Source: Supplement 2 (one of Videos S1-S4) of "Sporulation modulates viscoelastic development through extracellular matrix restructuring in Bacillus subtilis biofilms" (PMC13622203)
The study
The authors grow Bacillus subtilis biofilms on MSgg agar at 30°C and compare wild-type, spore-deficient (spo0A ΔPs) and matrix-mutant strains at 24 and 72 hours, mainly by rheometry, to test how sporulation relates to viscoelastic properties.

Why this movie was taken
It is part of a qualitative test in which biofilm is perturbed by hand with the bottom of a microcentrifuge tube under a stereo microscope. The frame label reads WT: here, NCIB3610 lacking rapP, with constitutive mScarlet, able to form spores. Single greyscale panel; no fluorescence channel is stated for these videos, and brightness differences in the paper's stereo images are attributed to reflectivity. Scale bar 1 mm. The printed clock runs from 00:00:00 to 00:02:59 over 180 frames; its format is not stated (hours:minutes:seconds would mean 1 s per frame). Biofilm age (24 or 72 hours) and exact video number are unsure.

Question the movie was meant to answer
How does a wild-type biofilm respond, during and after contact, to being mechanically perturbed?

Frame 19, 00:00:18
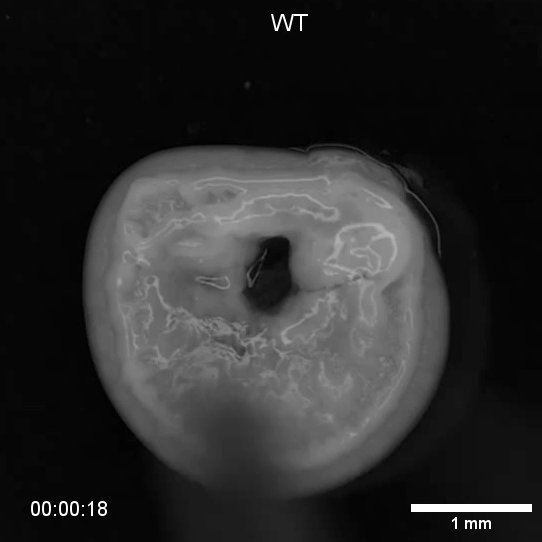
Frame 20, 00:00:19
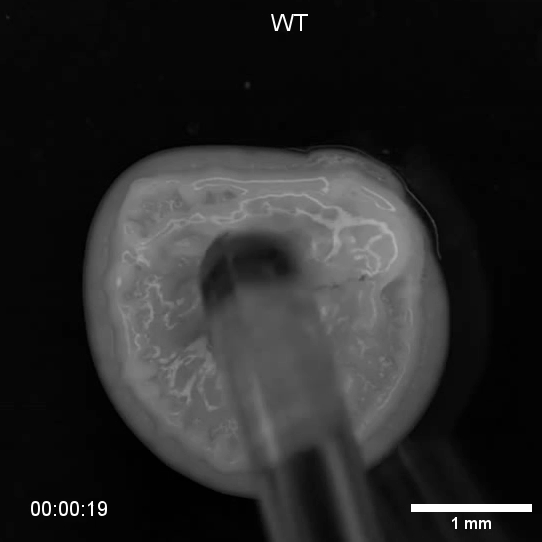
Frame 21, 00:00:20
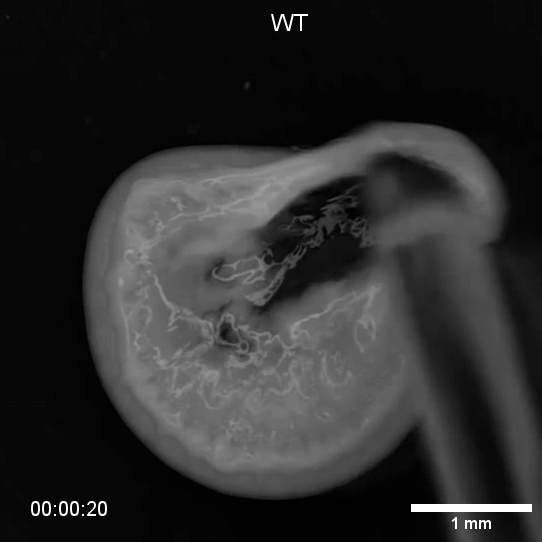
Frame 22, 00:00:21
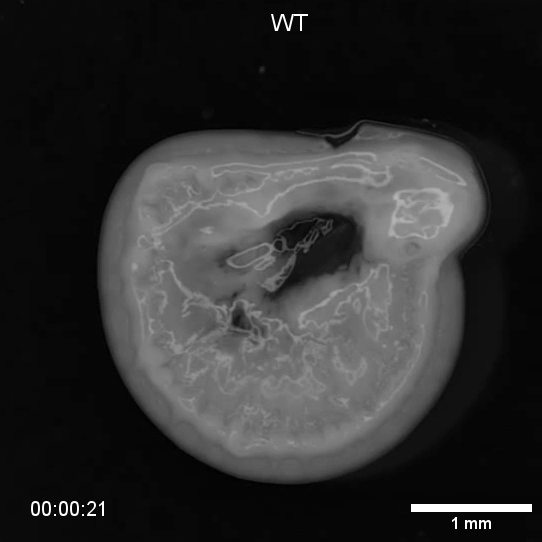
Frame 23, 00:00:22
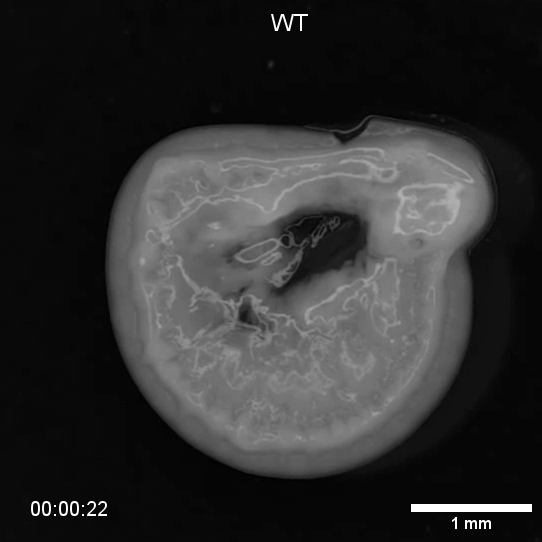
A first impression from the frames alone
The trench's outer end fills with thick material in one frame, by far more than the outer edge recoils. Seen: in frame 21 the rim sector is a narrow smooth band, roughly 0.3 mm thick, looped around the tip, with a dark zone behind it. In frame 22 the lobe is roughly 1 mm thick and carries a squarish outlined patch where the tip had been. By eye, allowing for the dish shift, the outer edge drew back only about 0.2-0.3 mm. Recoil of the band alone does not obviously supply that much material. Inference: there are three options. Biofilm stacked high against the tube may have relaxed back. Material scooped on the tube end may have been laid down as it lifted. Or a mound may have survived under the tube, since a similar outlined mound stood nearby in frames 19-20. Only the first is viscoelastic recovery, so reading the whole frame 21-22 change as elastic recoil may overstate elasticity.

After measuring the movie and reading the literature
Stretched biofilm rim thickens inward when tool leaves
In one movie, when the tube that stretched the edge of a bacterial biofilm is lifted, the stretched rim springs back mostly on its inner side and the pushed sector ends about as thick as before the push, so extra material from the tube is not needed, though not ruled out.

A tube tip drags the rim of a wild-type B. subtilis colony outward; in the next frame (21 to 22) a thin loop has become a thick lobe. Could recoil supply that much material? This is one event in one movie. Tube residue, biofilm height and movement within the one-second gap cannot be tested, so the cause is inferred.

The appearance is real. After registration the band ahead of the tip is 0.35-0.40 mm and the lobe 1.06-1.13 mm on six rays, while the outer edge withdraws 0.25-0.31 mm on 13 of 15 rays. But the same sector was already about as wide in frame 19: widths agree within 15% on 11 of 15 rays, and the other four are narrower afterwards. By width, no extra material is needed.

Nor was the area behind the band shown to be empty. Of the dark tip in frame 20, 58% lies over pixels that were biofilm both one frame before and one frame after (brightness 100, 38, 90). This needs a caveat: before scraping, the tip over biofilm is only mildly dark, so the tip may press biofilm thin or aside.

The most useful test is the arm of the band beside the tube, in full view, where nothing could be laid down. It widened in 17 of 17 columns at the main threshold (11 of 16 at the dimmest), by about 1.4-1.5 times. Its inner edge moved about 0.24 mm and its outer edge about 0.02 mm; the next frame pair, without the tool, gives 0.03 mm. Over the next 158 s the inner edge advanced another 0.13-0.14 mm, the outer edge stayed still, and the trench shrank 25%.

Springback of a stretched and probably heaped rim is the best account (about 75%). How much is elastic strain and how much a heap toppling or slumping is untested. The mound of frames 19-20 probably forms part of the patch, but tracking failed. A deposit from the tube is less likely as the main source (about 15%): a pale band on the tube in frame 21 could be residue, though a weaker one is seen before scraping. The reader's caution about elasticity stands; the doubt that the band could supply the material is not supported.

The Delta-Ps movie looks similar at lift by eye, without later refilling. Delta-pgsB tears; Delta-epsA-O is untestable.

The source paper already reports wild-type recoil in words, without edge measurements. Related rheology papers opened show no dragging test in the passages read. Low novelty.

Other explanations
1. The mound of frames 19-20 was carried outward under or against the tube and came into view. For: a similar outlined mound about 0.3 mm inward by eye. Against: patch matching 20->22 is weak (r 0.43-0.52), so identity is not shown; outlines are glossy reflections that change shape. Likely contributor to the patch (about 60%), not the whole effect.
2. Scooped material laid down as the tube lifted. For: a pale band crosses the tube behind the dark tip in frame 21, peak 92 against 65-76 on the shaft; frames 17, 18 and 20 show no such peak. Against: frame 15, before scraping, shows a similar weaker peak (92 against about 78); the width budget needs no deposit; the tube-free arm also widens. Tube residue cannot be tested, as the tube is out of view in frame 22. About 15% as main source of the patch.
3. Dish shift, threshold or splice. Registration good, four thresholds tried, next-frame control small, clock continuous. About 3%.

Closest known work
Nearest: PMC13622203 (opened by passages), the source: same movie, WT recoil stated qualitatively. Left over: the inner/outer split and its time course, one event. PMC7555405 (opened by passages): B. subtilis pellicle viscoelasticity and EPS by interfacial rheology; no scraping. PMC12934947 (opened by passages): B. subtilis colonies as swelling elastic gels; no dragging test in passages read. Titles and openings only: PMC12714748, PMC11653398, PMC9544383. Searches 16-18, 24-26, 28, 33, 34 found no description of rim thickening after dragging; several returned unrelated fields, so this is weak evidence of absence.

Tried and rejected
Tracking the squarish patch 20->22 (r 0.43-0.52): not usable. My first claim that the dark zone is simply tube optics: narrowed, since the tip over intact biofilm is much paler. My first widths were vertical cuts on four columns: replaced by nearest-edge widths on 17 columns and four thresholds. Log-time extrapolation of slow refill to 0.1 s gives 0.36 against 0.60 mm2: only suggestive, frame 21 is partly hidden. Delta-Ps trench at lift and at th 60: tube blur and dim biofilm. Delta-epsA-O contact unusable.

